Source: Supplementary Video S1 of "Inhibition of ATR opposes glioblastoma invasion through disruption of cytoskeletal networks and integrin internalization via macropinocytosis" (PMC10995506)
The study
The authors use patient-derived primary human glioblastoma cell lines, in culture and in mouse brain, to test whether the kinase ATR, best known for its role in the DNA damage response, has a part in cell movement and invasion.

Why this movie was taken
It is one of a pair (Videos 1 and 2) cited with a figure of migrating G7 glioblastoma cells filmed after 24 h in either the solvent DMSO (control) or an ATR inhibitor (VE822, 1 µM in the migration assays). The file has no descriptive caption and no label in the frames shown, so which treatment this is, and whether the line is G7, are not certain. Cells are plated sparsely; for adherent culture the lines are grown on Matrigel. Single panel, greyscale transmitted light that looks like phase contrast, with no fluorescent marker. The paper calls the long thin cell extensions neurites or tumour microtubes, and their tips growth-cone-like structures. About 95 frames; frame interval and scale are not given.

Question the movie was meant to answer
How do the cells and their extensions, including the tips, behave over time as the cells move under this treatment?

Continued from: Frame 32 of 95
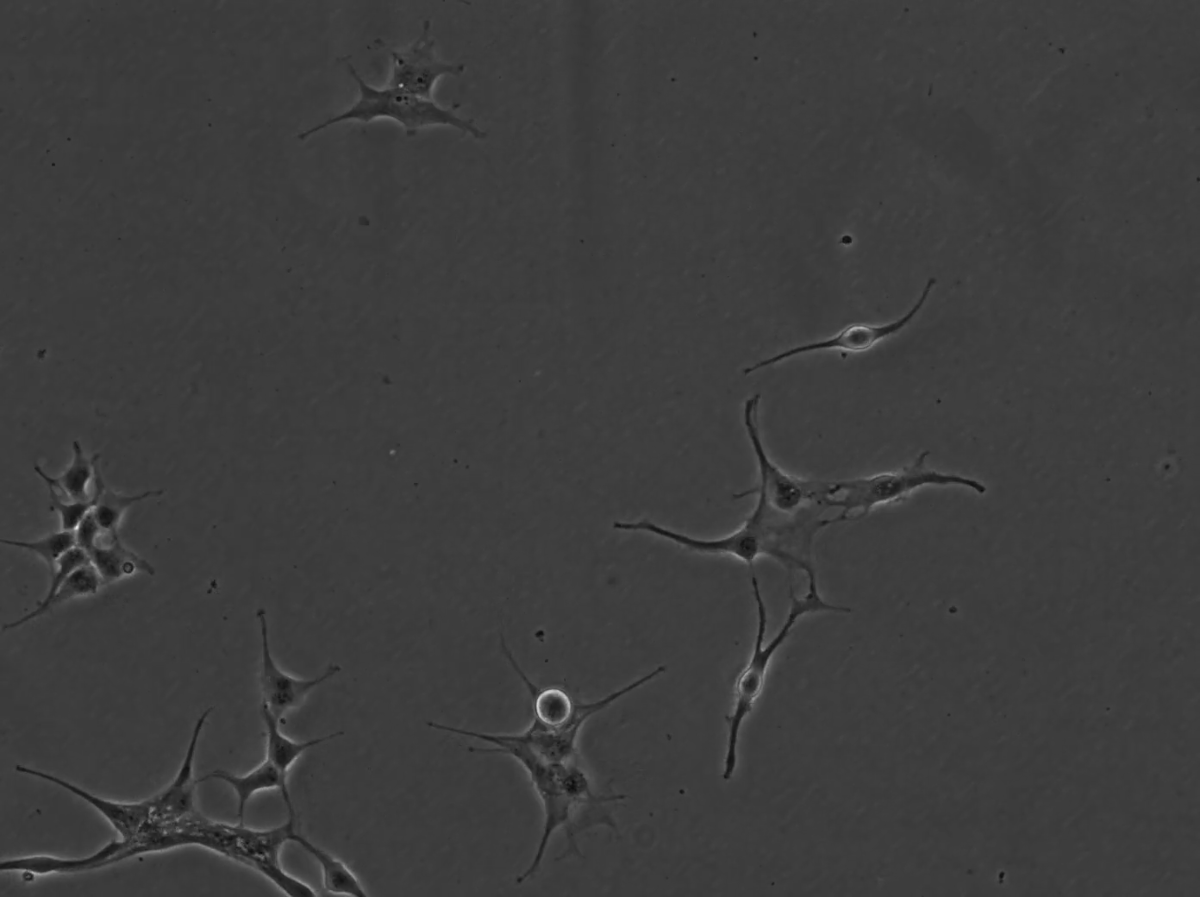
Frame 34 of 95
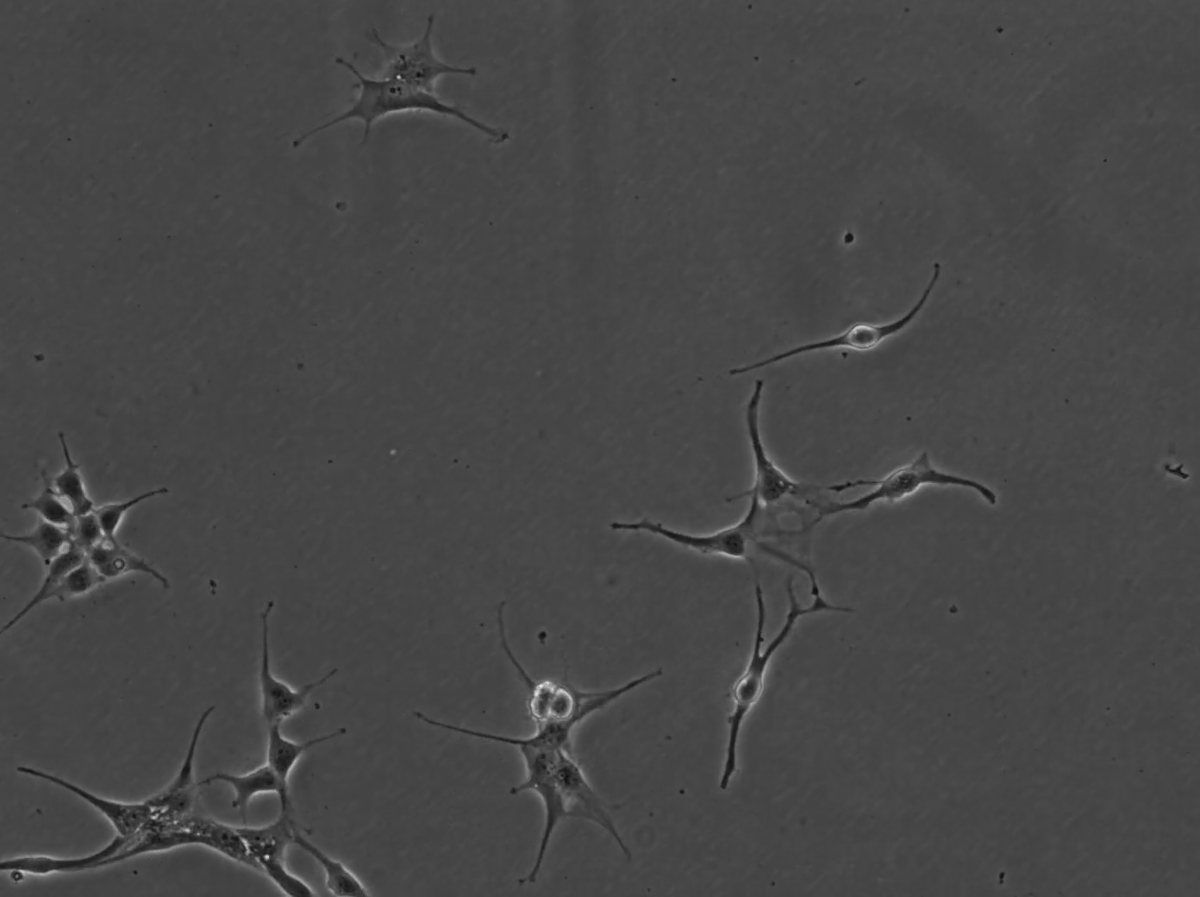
The large central cell has now divided, confirming that its rounding was mitotic. It stays a smooth sphere through frame 33, then by frame 34 forms two abutting lobes, so cleavage is fast next to the preceding rounded phase. One lobe has a knobbly, bleb-like margin, common as cortical tension is redistributed around cytokinesis; whether the daughters are fully separated is unclear. The long side process persists unchanged, supporting its assignment to a neighbour.

Below them, another cell turns a ragged thin margin into a straight, tapered process by frame 34, probably as actin spreading gives way to a microtubule-supported shaft.

The earlier outer daughter pulls its trailing cytoplasm into two strands around a widening gap while its body thickens and moves outward, and its tip advances less. Rear contraction against lingering adhesions would explain this. Its sister, the inner daughter, moves the other way: its body slides into the base of a long process with a nearly fixed tip, showing the same uncoupling of body and tip. The solitary cell still lengthens at both ends with little body movement.

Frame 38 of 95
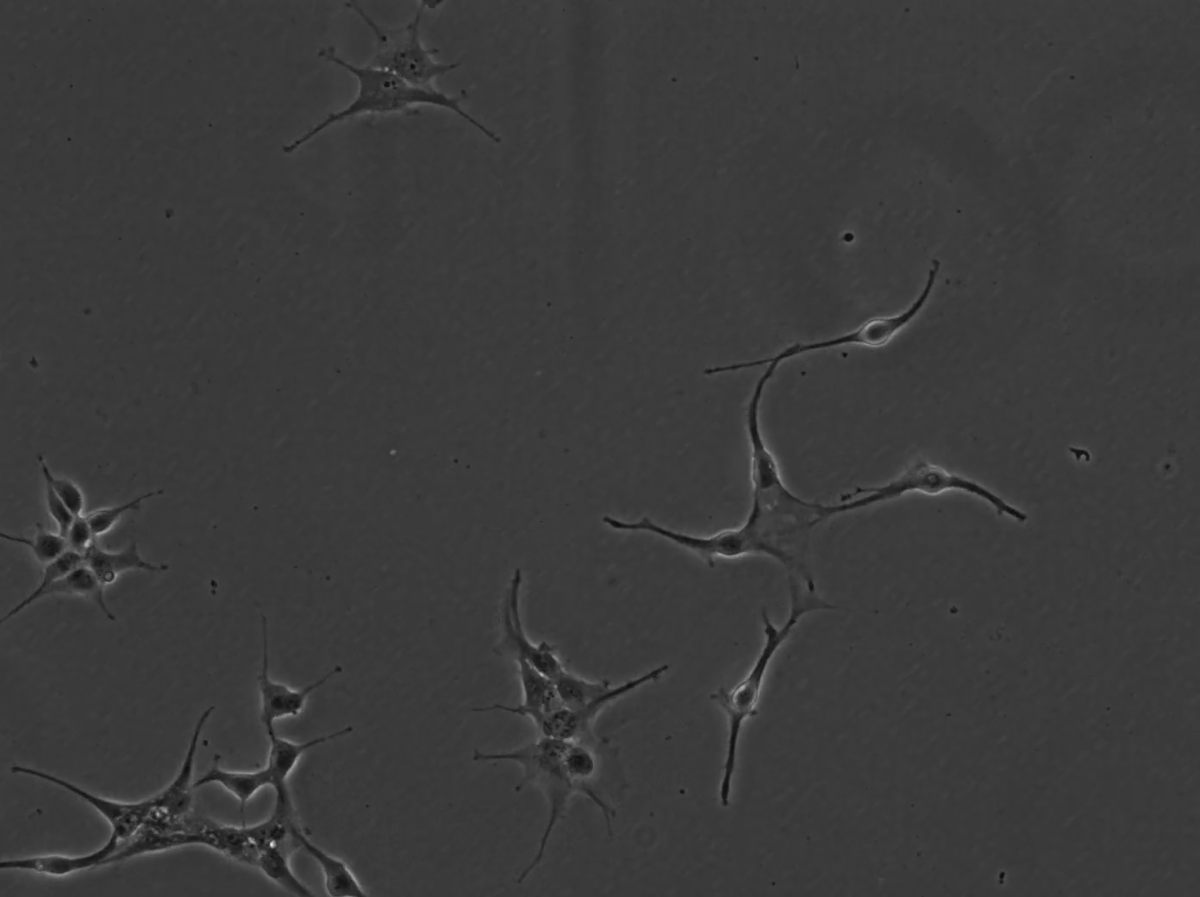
The newest daughters in the central group have respread within one frame of cleavage, probably as cortical tension falls and integrin adhesion resumes. By frame 38 their bodies are separating, and the thin process that ran past the mitotic sphere has thickened as cytoplasm spreads into it, so it may have served as a reused track, though its owner remains uncertain. The neighbour's long side process thins to a thread, then withdraws.

The lower cell is clearing its forked rear. Its body has been moving away from its sister, and one trailing branch still reached back to her until it shortened from frame 36, swelled at its tip and collapsed to a knob. The other branch stays anchored as a thin fan, while the opposite, leading tip creeps on. Probably one trailing adhesion fails before the other, and contraction pulls the freed branch in.

The earlier outer daughter releases one of its two trailing strands, which recoils as a beaded remnant while tip and body advance.

The inner daughter slides into its long process, whose tip meets the solitary cell's extension at frame 36 and bends along it. Neither recoils, but a true junction cannot be distinguished from overlap.

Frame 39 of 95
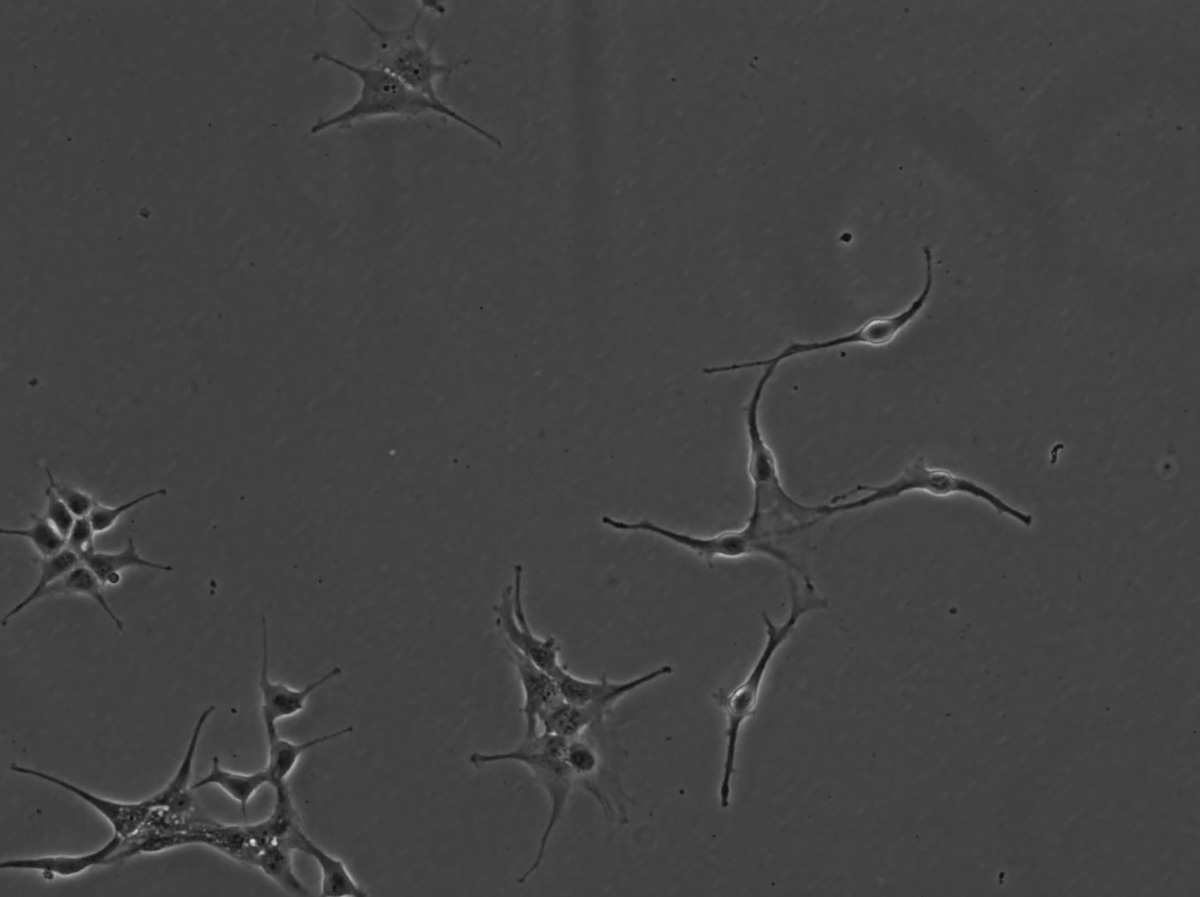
Most cells hold their anchored shape over this single interval, while the central group continues to rearrange. A thin side process seen there in frame 38 is gone by 39, another fast withdrawal. The upper cells now end in two distinct processes, and gaps open between the bodies, so recently respread cells are probably loosening contact as each gains its own traction.

In the upper pair, one cell shortens a long process while its base broadens into the body, as if retracted cytoplasm and membrane are being taken back in. Its opposite process stays anchored, so release is local to one adhesion site.

The earlier outer daughter moves body and tip slightly outward together, with its beaded remnant still trailing. The solitary cell's free tip creeps on. Its contact with the inner daughter's process persists without recoil, which argues against strong contact repulsion but does not show a junction. The lower cell's trailing fan loses its pointed edge but still holds, so release of the rear is only partial.

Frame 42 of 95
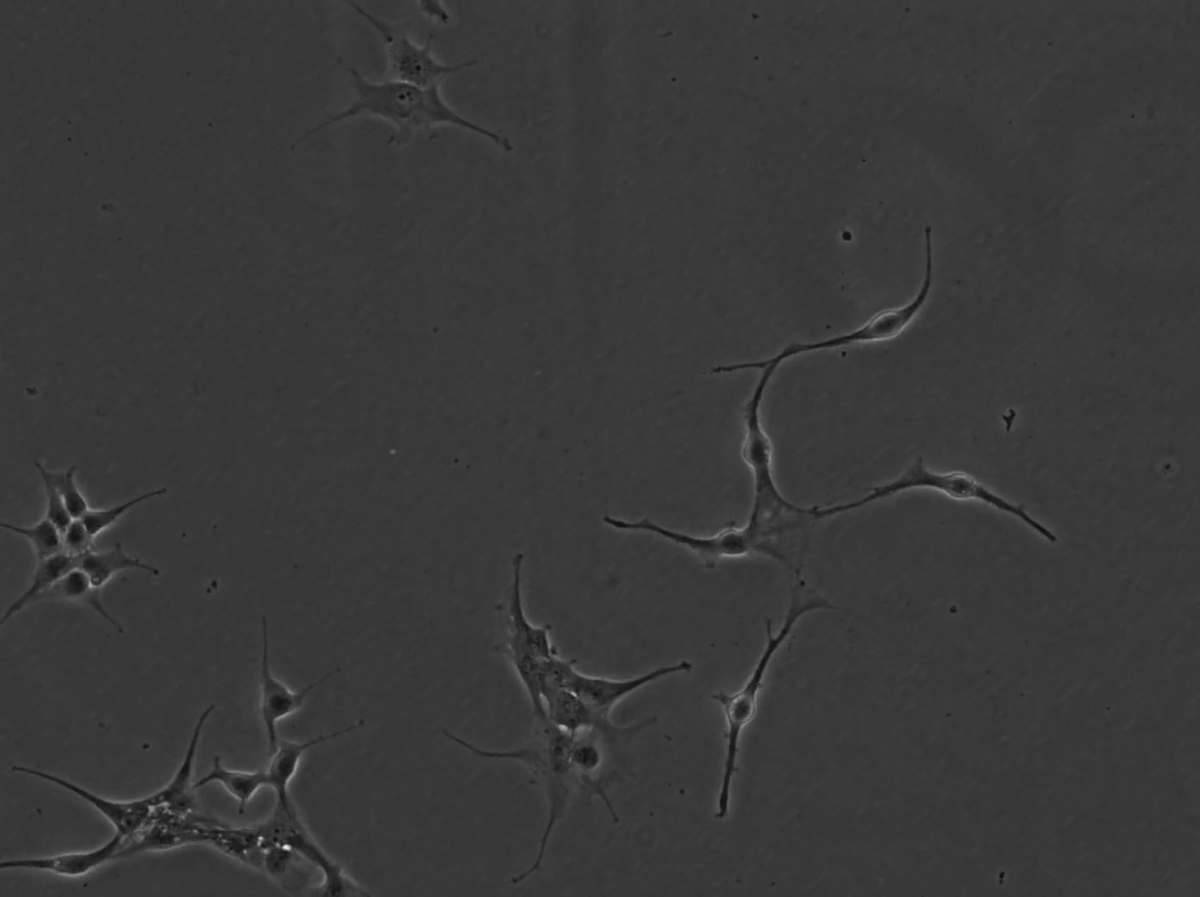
The cells are mainly moving their bodies along extensions that already exist, and no new division is evident. The earlier outer daughter advances steadily, its tip ahead of its body. Behind it, the beaded remnant shortens into the single trailing strand, probably by resorption after its adhesions failed. Coupled advance and rear clearance give this cell net travel.

The solitary cell's balance is tipping: its free tip lengthens and its body now follows, while the opposite tip only fluctuates. The inner daughter slides its body toward their contact, so the contact is neither repelling it nor stopping body transport.

The lower cell keeps a thin fan at its rear, with the collapsed branch left as a slender spike, while its body and leading tip shift farther from its sister. It is travelling against one lingering rear adhesion, which stretches the trailing end between fan and body.

The central group keeps spreading: one side process thins as it lengthens, another extends, and a faint curved process appears by frame 41. In the upper pair, one process shortens as its neighbour thins and lengthens, suggesting local control of each extension.

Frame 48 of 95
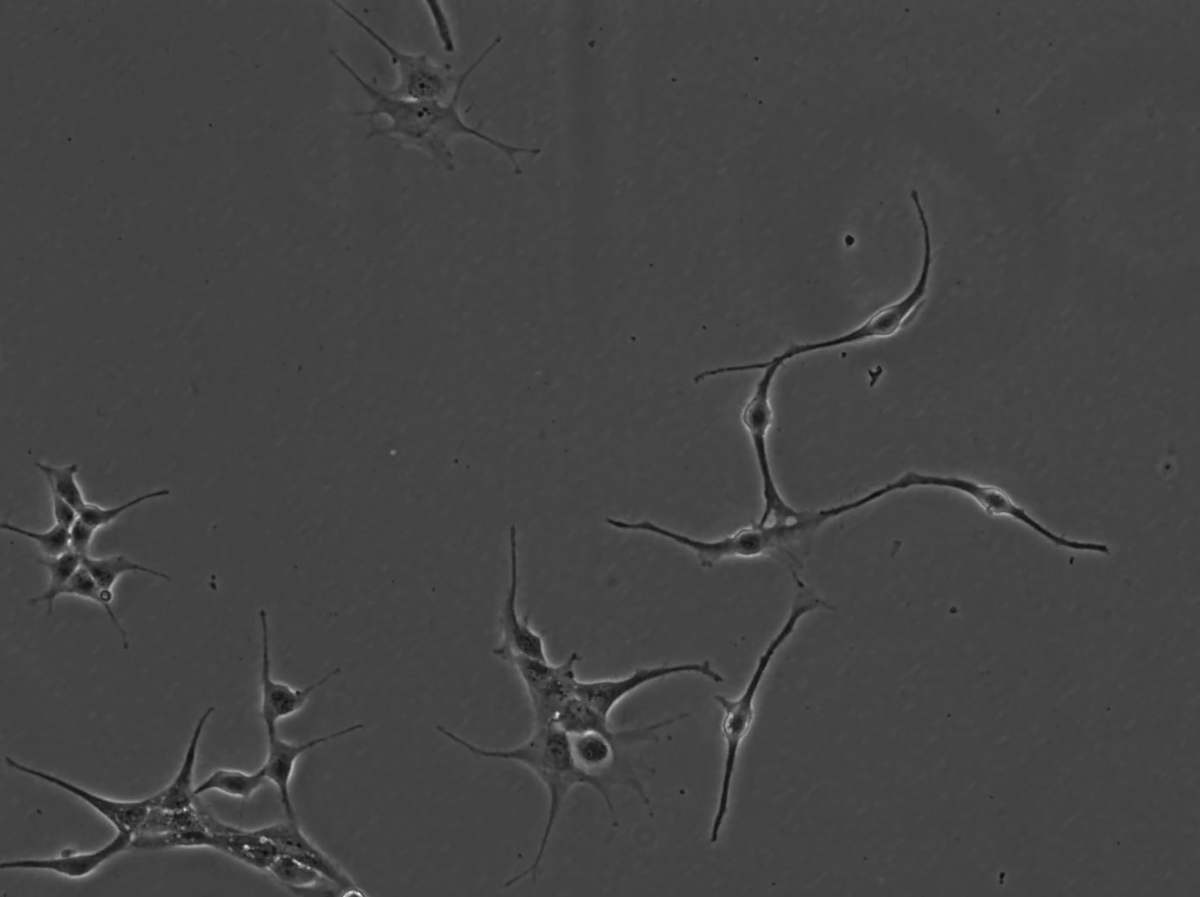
The earlier outer daughter keeps travelling outward while still tethered: its tip and body advance, its rear side-spike is absorbed, and its long trailing process stays continuous with the thin zone it left behind. That zone draws in from a broad sheet to narrow strands around bright gaps, probably as contraction and outward pulling condense it between remaining adhesions. Its sister, the inner daughter, moves its body away from the same zone, toward the solitary cell, along a process that barely changes. The two sisters thus pull on the shared zone from different sides.

The solitary cell extends both tips again around a nearly stationary body, so the shift noted earlier has not become sustained travel.

The lower cell absorbs its collapsed rear branch completely by about frame 45. Its leading tip keeps advancing and its body follows, while the remaining rear fan holds its place, so the whole cell becomes longer and thinner.

In the central group, one body gains a bright rim around its dark core from frame 44. This may be another mitotic rounding, but a cell thickening over its neighbour is possible. Around it, thin processes lengthen. In the upper pair, one process forks at its tip while another withdraws.

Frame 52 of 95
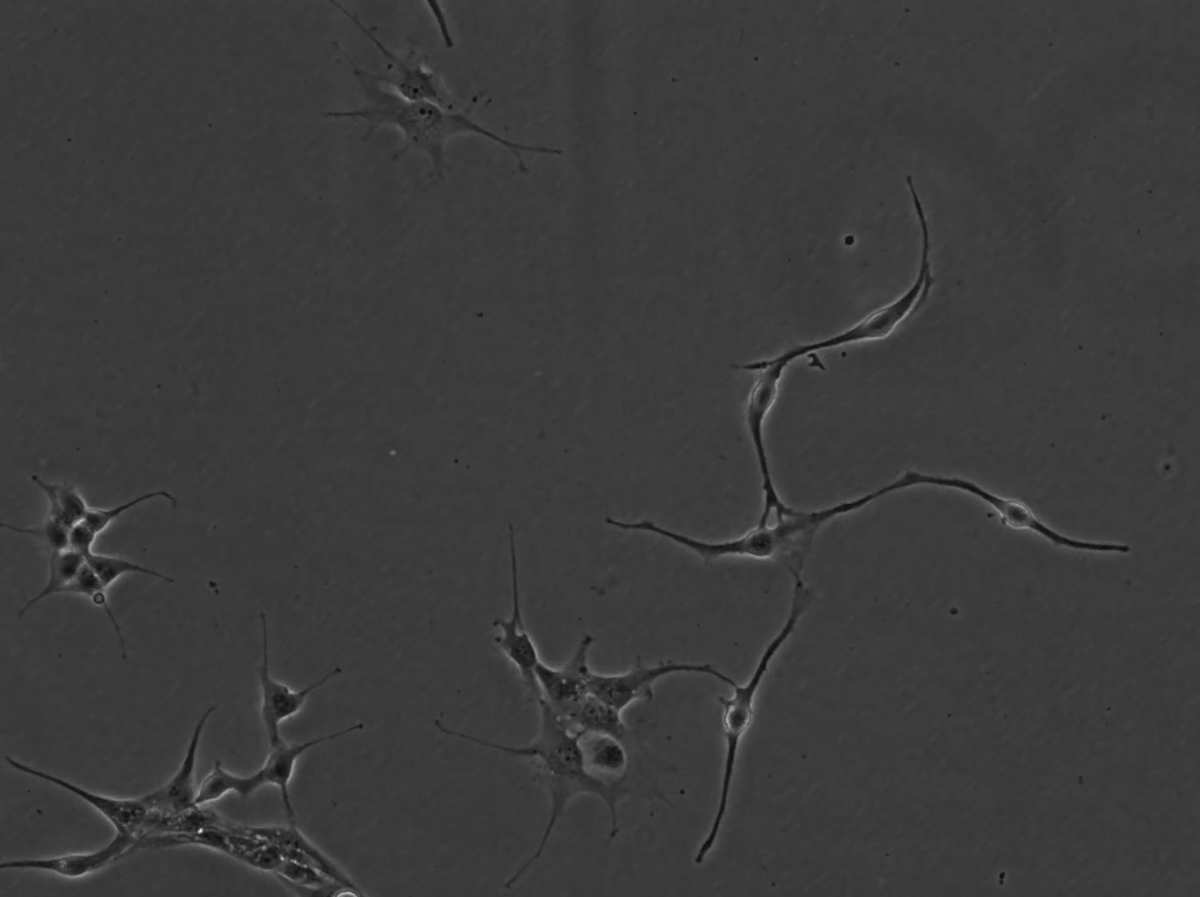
The cells are consolidating contacts while each anchored extension continues to grow or shrink on its own. From the central group, one cell's process reaches the lower cell's body by about frame 50, meeting its side spike and tapering to a fine tip. Neither cell recoils, though a junction cannot be distinguished from touching. The lower cell gathers its trailing fan into a narrow rear end against the thin zone left by the daughters. Its leading tip lengthens while its body stays put, another separation of tip from body.

The solitary cell's rear process, beyond the contact, shortens quickly to frame 50, then stalls, while its free tip advances. The inner daughter's body slides toward this contact, and the gap beneath it narrows, probably under tension. The outer daughter still advances at both tip and body.

The bright-rimmed central body remains undivided, with a dark core beside a pale crescent and fewer surrounding processes. Its duration beyond earlier mitoses weakens, without excluding, the mitotic reading; a thickened cell or large vacuole is possible. In the upper pair, one process withdraws while the forked one lengthens.

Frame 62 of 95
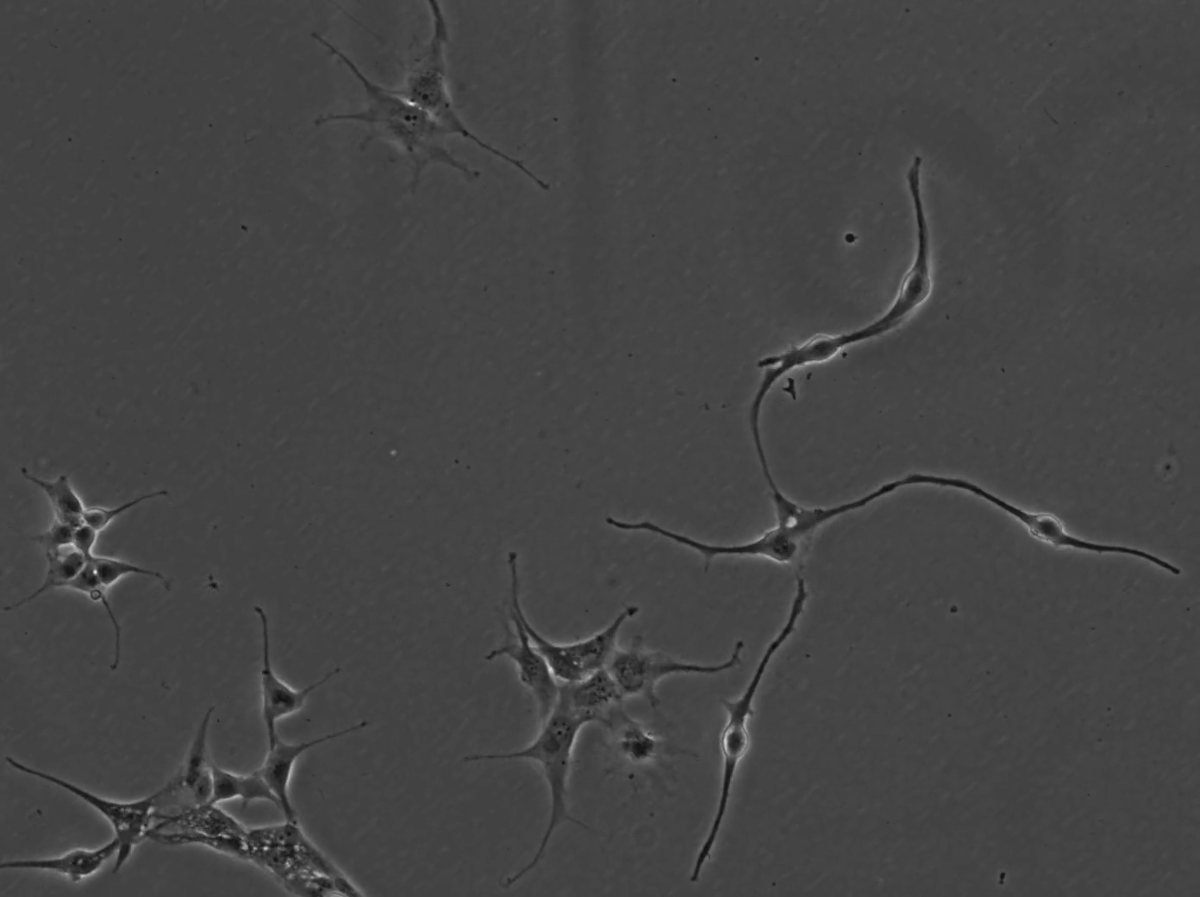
The inner daughter is using the solitary cell's extension as a track. By frame 57 its body rounds the bend at their contact, and by 62 it lies alongside that process, while its rear draws into a thin thread still anchored near the zone it shared with its sister. Traction on a neighbour, with rear adhesions slow to release, would explain this. The solitary cell's body moves toward its free tip as that tip advances, so its balanced phase has given way to net travel.

The central process lets go of the lower cell by frame 54, shortening quickly and then partly regrowing; that contact was transient touching. The lower cell's rear sprouts a brief branch, loses it by 57 and narrows to a taper. Its body slides well along the shaft toward the leading tip, which slows, so the nucleus catches up after the tip has led.

The bright-rimmed central body collapses around frame 57 without visible division, leaving a compact dark core with fine radiating fibres. Mitosis now looks unlikely; vacuole collapse, degeneration or an engulfed or overlapped cell remain possible.

The outer daughter continues outward, its tip outpacing its body.

